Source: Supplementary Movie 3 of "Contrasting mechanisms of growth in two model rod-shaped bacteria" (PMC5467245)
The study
The authors use total internal reflection fluorescence microscopy (TIRFM) and single-particle tracking to follow MreB, an actin-like protein associated with the machinery that builds the sidewall, in rod-shaped bacteria grown in different media.

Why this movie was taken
It compares exponentially growing Bacillus subtilis cells in two media at 37 °C, on agarose pads: left panel, CH (rich, casein hydrolysate); right panel, M9SE (poor). The panels carry these labels and "MreB". The cells express GFP-MreB from the native locus as their only copy of mreB. The single grey channel is GFP fluorescence; TIRFM lights only about the bottom 200 nm of the cell, so the signal is MreB at or near the membrane facing the coverslip. The paper calls the fluorescent assemblies "patches". Exposure 100 ms, one frame per second, about 2 min; the printed clock reads 00:00 to 02:01 (min:s). According to the caption, the last frame is a maximum intensity projection, not a time point. No scale bar is visible; the camera pixel was 64 nm, but whether the file keeps that scale is not stated.

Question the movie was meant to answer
How does MreB behave over time in cells growing in each medium, and does its behaviour differ between the two?

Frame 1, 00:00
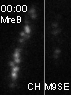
In these rod-shaped cells, MreB, a bacterial actin homologue, polymerises on ATP into short membrane-bound filaments. It works with the Rod machinery: transmembrane partners (MreC, MreD, RodZ), the glycan polymerase RodA and crosslinking class B PBPs, which insert peptidoglycan into the sidewall so the rod lengthens without widening. In earlier work on B. subtilis, patches moved roughly across the long axis, driven by wall synthesis rather than by filament treadmilling. Rich medium makes cells grow faster, so the sidewall must be built faster. The cell could achieve this with more active complexes, faster ones, or both, and the comparison can probe this through patch number, speed, direction and lifetime.

At the start, MreB in the CH cells is already assembled into separate patches, not a continuous helix or an even coat. At least eight are strung along the rods, some offset toward one flank and some possibly several assemblies merged by the resolution limit. The M9SE panel shows only about four faint ones. That could mean fewer or smaller assemblies in slow growth, but a shorter cell, lower expression or weaker evanescent illumination would look similar. One frame cannot say which patches are moving.

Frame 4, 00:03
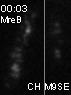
MreB patches in both media are already moving, mostly across the rod rather than along it, as expected if wall-synthesising complexes carry short filaments around the circumference. In the lower CH rod, a patch on one flank shifts inward over about two seconds and merges optically with its neighbour, while signal just above spreads toward the opposite flank. In the upper rod, a smaller flank patch also moves inward, beside a bright one that barely shifts. Opposed movement in neighbours argues against stage drift or one rigid helix turning, and suggests that complexes work independently.

In M9SE, the lower member of one pair and the uppermost patch each move sideways by a fraction of a cell width, so slow growth has not stopped MreB. Three seconds is too short to compare speeds.

CH patches dim almost together. Bleaching probably contributes, along with movement out of the evanescent field, so fading does not by itself show disassembly.

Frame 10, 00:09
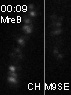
MreB assemblies in the CH cells cross the rod steadily and separately, as expected if each is carried by its own wall-synthesising complex. Below the bright upper cluster, a patch brightens as it moves from one flank toward the midline, probably because it enters stronger evanescent light, though added subunits could contribute. In the lower rod, one patch traverses toward a flank while its neighbour enters from that flank and moves the opposite way, strengthening the case against drift or a rigid helix. The upper cluster broadens and resolves into two parts, so it probably held more than one assembly.

In M9SE, the lower pair also separates sideways in opposite directions, and the upper member of the other pair creeps inward while its partner barely shifts. Each of these three covers only about a tenth to a seventh of the visible width in six seconds, against about two fifths for the CH movers. This hints at slower movement, from very few patches.

Renewed brightening in CH makes bleaching an unlikely main cause of the earlier shared dimming; focus or movement fits better.

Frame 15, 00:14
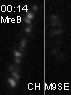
MreB assemblies in the CH cells converge from opposite flanks, which is best explained by separate complexes inserting glycan in opposite directions around the rod. Midway down the chain, two faint patches each cross roughly a quarter of the visible width in about two seconds, then merge optically into one bright patch at the midline. This summed signal and stronger illumination could explain the brightening without new polymerisation. In the upper cluster one member now dominates, and the patch above it moves inward from a flank before broadening.

Other CH patches lose most of their signal as they slip toward a flank, while neighbours brighten, so global dimming cannot explain it. Following the membrane out of the evanescent field fits best, although disassembly is not excluded.

In M9SE, the lower pair drifts only slightly farther apart and both members dim, while diffuse signal strengthens at the upper end. This fits slower movement, but the weak signal makes it tentative.

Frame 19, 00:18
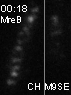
MreB assemblies in the CH cells now appear to pass one another, which supports the view that neighbouring complexes build wall along separate tracks. The bright patch that formed midway down the chain by convergence spreads into a faint band within about a second and is nearly gone by the next. Two assemblies crossing and parting would explain this better than a lasting fusion, although rapid disassembly is possible.

In the upper cluster, one member moves to a flank and fades while the other moves inward from the opposite flank and brightens. These two travel the same way, but the patches just below drift the other way and weaken. Neighbours can therefore share a direction without the whole cell adopting one, and fading at a flank fits filaments following the curved membrane out of the evanescent field.

In M9SE, the second assembly holds its place as a sideways band and the uppermost signal condenses, while the lower pair almost disappears. No clear crossing occurs there, consistent with slower movement, though such weak patches give poor tracks.

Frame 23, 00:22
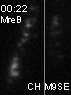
The MreB assemblies in the CH cells keep crossing and being replaced, so a stretch of sidewall seems to be served by successive complexes rather than one fixed one. The bright upper patch that had come in from one flank continues to the opposite flank and fades there over about three seconds. Its gradual dimming fits a filament following the curved membrane out of the evanescent field better than abrupt disassembly. Just below, a faint flank patch brightens within two seconds and then shifts inward, while diffuse flank signal between the two condenses into another patch. Arrival from the cell's side explains both, though local assembly could contribute. The topmost patch drifts the other way as it fades.

The mid-chain patch vanishes, leaving a gap, while two lower patches spread and join optically along one flank.

In M9SE, the uppermost signal stays put and resolves into two parts, while the band below weakens without a clear crossing, again consistent with slower movement.

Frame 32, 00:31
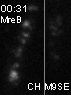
The MreB assemblies in the CH cells cross again, this time with the whole sequence visible. The topmost signal nearly disappears, returns as a faint pair, condenses into one bright spot by 00:28, then spreads into a dim sideways band within three seconds. Two short filaments passing on neighbouring tracks explain this better than brief growth and disassembly. The upper patch below moves toward one flank, widens into a band, and regains a compact form nearer the opposite flank, through another crossing, replacement, or a reversal, which in other work is frequent (PMC11208587).

The mid-chain gap refills within seconds, so that sidewall had lost visible MreB only temporarily. The lowest cluster stays bright and nearly in place, perhaps because several assemblies overlap or some are not moving.

In M9SE, the lower patch drifts about a fifth of the visible width inward over nine seconds, against a quarter in about two seconds for the converging CH patches at 00:10–00:12. The upper pair separates toward opposite flanks and dims. This strengthens the case for slower, still bidirectional movement, though the tracks remain few and faint.

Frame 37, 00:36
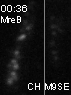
MreB assemblies in the CH cells keep travelling at a fairly even pace, as expected for filaments carried along by continuous glycan insertion. The bright upper patch moves toward one flank in near-equal steps for about three seconds, then dims and spreads. The topmost band shrinks toward that same flank and disappears by 00:34, probably following the membrane out of the evanescent field. Below, one member of a pair moves to the opposite flank. Its partner dims, then a compact spot shifts inward from that side, and the two signals join at 00:36 into one brighter oblique patch. The brightening therefore needs no new polymerisation.

The lowest cluster spreads into at least two assemblies, supporting overlap as a reason for its brightness, and the patch above it also resolves into a pair.

In M9SE, the lower patch creeps only slightly over five seconds, while a fainter neighbour just above it enters from a flank and moves inward by about a seventh of the visible width, the opposite way. Pace therefore differs between neighbouring complexes in poor medium too, and one slow patch cannot show that all M9SE complexes travel slowly.

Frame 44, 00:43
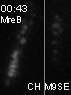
MreB assemblies in the CH cells part after meeting, which supports crossing by separate complexes over lasting fusion. The bright upper patch tightens, broadens into a sideways band, and by 00:43 leaves a compact spot nearer one flank with only a faint trace on the other side. Just above, a diffuse flank streak at 00:40 resolves into two spots that shift inward together over three seconds. Glycan insertion may be driving both the same way on neighbouring tracks, so independent complexes can still share a direction.

Lower down, separate patches crowd into an almost continuous band. Overlap of several assemblies at different points in their crossings is likelier than a long filament, since the grain keeps changing. The lowest member fades strongly, so the earlier suggestion of immobile assemblies there is weakened.

In M9SE, a patch near the upper end travels inward from a flank and brightens, covering nearly a third of the visible width in seven seconds, close to the pace of many CH movers. The others shift by about a tenth or less, and the brightest changes intensity almost in place. Slow medium therefore contains at least one fast complex among slower ones.

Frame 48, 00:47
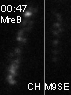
MreB assemblies in the CH cells complete another crossing, this time nearly start to finish in about four seconds, as expected for two complexes moving in opposite directions. The bright upper patch tightens by 00:44, stays compact while shifting toward one flank in near-equal steps, and by 00:47 has parted from a dimmer spot on the other side. The pair above it shifts toward that same flank and fades within two seconds, probably leaving the evanescent field.

Near the upper end, a faint patch moves inward from one flank and meets signal from the other at 00:46, forming a sideways band. The brightest spot of the cell stands a second later on that second side, so it probably arrived there with a larger assembly, or several together, rather than by growth of the faint patch. The crowded lower band thins and resolves into separate spots, while signal returns at its lower end, confirming turnover there.

In M9SE, the patch near the upper end continues its inward journey, and one mid-cell patch condenses and brightens while shifting by roughly a seventh of the visible width. The others move less, so most assemblies there remain slower than the CH movers.

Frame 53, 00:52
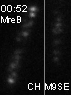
In CH, MreB assemblies on adjacent tracks are carried in opposite directions, the clearest sign so far that wall-synthesising complexes choose direction independently. Two patches a short distance apart slide past each other in near-equal steps from 00:48 to 00:52, each covering about half of the visible width, and the lower dims as it nears its flank.

The bright upper patch also crosses steadily, away from the flank where it appeared, staying compact and brightest from 00:48 to 00:50 before dimming. A larger assembly, or several travelling together, in strong evanescent light fits this. The patch at the upper end brightens over five seconds while shifting the other way by about a quarter of the width. The lowest brightens too, with little shift, so local assembly or arrival from the cell's side remain possible there.

In M9SE, the fast patch near the upper end completes its passage toward the far flank and fades, about 15 seconds after it entered. A fainter one above it moves the same way by about a fifth of the width in five seconds, while the mid-cell patch fades and the rest shift by only a tenth or less. Most M9SE movement is again slower, but not all of it.

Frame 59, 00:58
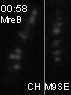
MreB assemblies at the upper end of the CH chain now move in opposite directions, so the bright pair there was two separately driven complexes. The topmost patch shifts toward one flank from 00:54 and is almost gone by 00:56, while the one just below creeps toward the other flank as it dims. The bright lowest patch holds until 00:54, spreads sideways by 00:56 and vanishes by 00:58. Overlapping assemblies parting would explain this, but disassembly is also possible.

In the lower rod, a flank spot flashes at 00:56 for a single frame and is too brief to read as transport. Signal then spreads into a sideways band and strengthens toward the opposite flank by 00:58, so another assembly is probably entering there. The patch below moves inward by about a third of the visible width over six seconds, so speeds or pauses vary even in CH.

In M9SE, the second assembly condenses and brightens while shifting about a fifth of the width toward one flank, as the lowest creeps the other way by about a tenth. Opposed movement in one cell shows that complexes in poor medium also work separately, and the brightening shows that the patches' faintness is not fixed.

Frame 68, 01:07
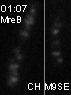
In CH, wall-synthesising complexes again carry MreB on neighbouring tracks in opposite directions. In the lower rod, an assembly that entered from one flank becomes a very bright spot by 01:00. It then moves steadily toward the other flank and dims by 01:07, having crossed about 40% of the visible width in eight seconds. The patch just below drifts the other way and widens into a band, while near the lower end an assembly enters from a flank and brightens as it moves inward. The brightest upper patch stretches obliquely at 01:02 and leaves mainly one member by 01:04, again consistent with overlap and parting.

In M9SE, the lowest MreB patch gives a clean, steady track: it creeps toward one flank by roughly a quarter of the visible width over nine seconds, while its neighbours stay or shift slightly the other way, excluding drift. Its gradual progress indicates slow transport rather than a pause, at perhaps a third to half the pace of these CH movers, though this is one track.

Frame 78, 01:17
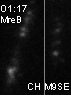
In M9SE, the lowest MreB patch continues its slow journey at a similar pace, creeping another quarter or so of the cell width toward the same flank over ten seconds and fading as it arrives, probably as the filament follows the curved membrane out of the evanescent field. The second patch shifts slightly less the same way. The band between them condenses almost in place into one bright spot by 01:14, which could reflect overlap of converging assemblies or local assembly.

In CH, the uppermost MreB spot moves about a third of the visible width in three seconds while the one below barely shifts, so speeds still vary there. The lower of the bright upper pair shifts toward one flank until 01:12, reappears farther back by 01:14 and shifts the same way again, probably a second complex using nearly the same track. The lowest patch fades toward its flank by 01:12; just above, signals gather into the brightest spot as mid-chain empties.

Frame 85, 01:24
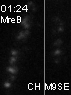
In CH, the two bright upper MreB assemblies prove to be separately driven: from 01:18 the upper one moves about a third of the visible width toward one flank in five seconds, brightens, then fades, while the lower drifts toward the opposite flank and dims. Renewed signal follows the lower one's direction from 01:22, probably another assembly on a nearby track. The lowest signal condenses by 01:20 and then shifts steadily toward a flank. Mid-chain, empty at 01:17, regains two patches, so visible MreB was again lost there only briefly, though arrival and local assembly look alike.

In M9SE, the bright spot that condensed by 01:14 now creeps about a seventh of the visible width in seven seconds, and the second patch moves about a fifth the same way. The illuminated outline of the cell slides slightly in that direction too, but by only about a twentieth, and the uppermost patch hardly moves, so most of the displacement is transport. Even the faster of these two remains slower than the CH upper patch.

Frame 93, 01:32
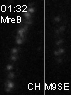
In M9SE, the brightest MreB signal opens out into two assemblies, so at least some of its brightness came from overlap. From 01:25 it lengthens into an oblique band, and by 01:32 the brighter member has moved about a third of the visible width toward one flank in eight seconds, leaving a partner near the other. The cell itself slides a little the same way, so the transport is nearer a quarter. The second patch fades near its flank while the uppermost brightens in place.

In CH, the lowest MreB patch holds still until 01:27, then moves inward by about a third of the width in five seconds, while a patch above it drifts the opposite way. A mid-chain patch moves inward by about a quarter of the width in three seconds, stops, and travels back as one compact signal of steady brightness. A reversal explains this most simply; other work finds that MreB filaments often reverse (PMC11208587), although a second complex taking over is possible.

The empty stretch above refills from 01:29, and the upper end gains a bright patch, by arrival or assembly. The leading M9SE complex travels at somewhat more than half the usual CH pace.

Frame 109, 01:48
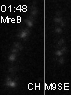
MreB assemblies in M9SE appear to be carried slowly in the same direction on neighbouring tracks. The two members that opened out by 01:32 each shift about a fifth of the visible width over 16 seconds. The leader fades toward its flank while the follower moves inward and brightens. The cell's own slight slide accounts for only a small part, since the uppermost patch hardly moves. The signals just above the middle condense into one spot by 01:40, which then stays almost in place, so some assemblies may be paused or very slow.

In CH, transport is faster. In the upper cluster, a patch moves inward from one flank by about half the width, brightest at 01:35–01:37, then stretches with its neighbour into an oblique band that is compact again by 01:45. Entry into stronger light and overlap of successive assemblies explain this better than one filament growing and shrinking. The patches above fade by 01:40 and another appears by 01:48. Mid-chain, a patch crosses about 40% of the width from 01:40 to 01:48, slower than some earlier CH movers but still several times faster than the M9SE pair. The lowest signal persists nearly in place, through overlap or pausing.

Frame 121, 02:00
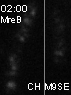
MreB assemblies in CH are still being transported and replaced after two minutes, so the dynamics look sustained rather than a brief response. In the upper cell, a patch moves in near-equal steps toward one flank, covering about half the visible width in roughly eight seconds. It brightens until 01:52, then fades, consistent with entry into and exit from stronger evanescent light. The bright patch below spreads into a faint pair by 01:52, probably overlapping assemblies separating. Farther down, the dark stretch above the lowest patch regains several assemblies from 01:54 while the region above empties; arrival and local assembly look alike. The lowest signal persists almost in place.

In M9SE, the brightest patch keeps its row and widens into a sideways band by 02:00, perhaps as a neighbour overlaps it. A faint patch at the upper end creeps about a fifth of the width toward one flank in twelve seconds, while two below it fade. At the lower end, one faint assembly nears a flank and disappears as another enters from the opposite side. MreB is thus mobile in both media. Over the whole recording, directed M9SE patches move at well under half the typical CH pace, with a few exceptions, in this one pair of fields.

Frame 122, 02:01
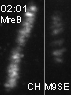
MreB does not suddenly fill the cells here: this frame is the maximum-intensity projection, which gathers the brightest signal at each point over the two minutes. In CH, MreB assemblies have visited nearly all the visible sidewall, so most dark stretches seen earlier were only temporarily empty. A narrower, dimmer waist remains mid-chain, probably a junction between cells, which may explain some of the recurring mid-chain gap.

In M9SE, MreB leaves separate sideways bands, several spanning most of the cell width, with dim gaps between them. These match the rows noted earlier and support motion around the circumference, although the cell's slow sideways slide of about a quarter of its width also broadened them. The bands tilt in different directions, which argues against one rigid helix.

Denser coverage in CH does not require more assemblies at once: earlier frames held a similar number of bright patches per length of cell in both media. Faster crossing and replacement would explain it, since at the paces seen a CH patch crosses the visible width in roughly 16 seconds and an M9SE patch in nearer 50. The projection itself discards timing, and weak M9SE signal may hide some tracks.

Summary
MreB forms short membrane filaments that work with the glycan polymerase RodA and crosslinking PBPs to build the sidewall; other work shows that wall synthesis drives their motion. In both media, MreB was already in separate patches at 00:00, and many then moved roughly across the rod.

In CH, patches crossed, parted and were replaced within seconds. Neighbours slid past each other in opposite directions from 00:48 to 00:52, and mid-chain stretches emptied and refilled (00:22–00:31, 01:17–01:24). Fading near flanks often fitted filaments following the membrane out of the evanescent field, though disassembly was rarely excluded.

In M9SE, the cell was shorter and its patches fainter, but their number per length of cell was similar. Most kept their rows and moved slowly: one crept across from 00:58 to 01:17, and a bright signal opened into two by 01:32. One upper patch was unusually fast (00:36–00:51). Motion continued in both until 02:00. The projection at 02:01 shows nearly continuous coverage in CH but separate sideways bands in M9SE.

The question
MreB patches move around the circumference in both media, individually and in both directions: CH shows this at 00:48–00:52, M9SE at 00:03–00:09 and 00:52–00:58. In these fields they move slower in M9SE. Directed patches typically cover about 6% of the visible width per second in CH and 2% in M9SE, a 2.5-fold difference (about 44 and 17 nm/s if the file keeps the 64 nm camera pixel). The ranges overlap only at the edge. The M9SE cell slides sideways by about a quarter of its width over the movie, too little to change this. Bright patches are about equally dense along the rods, so faster growth here goes with faster rather than more crowded assemblies; later work also reports that B. subtilis MreB speed follows growth rate (PMC6355991). Few cells are shown, dim M9SE patches may be missed, and one movie cannot establish the difference for the population.

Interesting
Neighbouring CH assemblies travel in opposite directions (00:48–00:52, 01:00–01:07), while others share one (00:40–00:43). Each complex probably chooses its direction independently, as earlier work concluded (PMC5854468). I am confident of the opposed motion, less so of its cause. Tracking many neighbouring pairs would test whether directions are uncorrelated.

M9SE bands at 02:01 leave dim gaps. Sidewall synthesis may reuse preferred zones, or too few assemblies may have passed in two minutes. I favour the second, with moderate confidence, because an M9SE crossing takes nearly a minute. Longer recordings, with the signal matched between media, should fill the gaps if it is right; labelling new wall would show whether synthesis is banded.

Pace varies within each medium: some patches hardly move, such as the lowest CH signal (01:32–02:00) and an M9SE spot after 01:40, and one CH patch seems to turn back (01:24–01:32). They could be paused or reversing, as seen in other work (PMC11208587), or successive overlapping assemblies. Variation is fairly sure; pausing and reversal are not. Faster imaging of MreB with labelled RodA or PBPs, and blocking wall synthesis, could separate these.

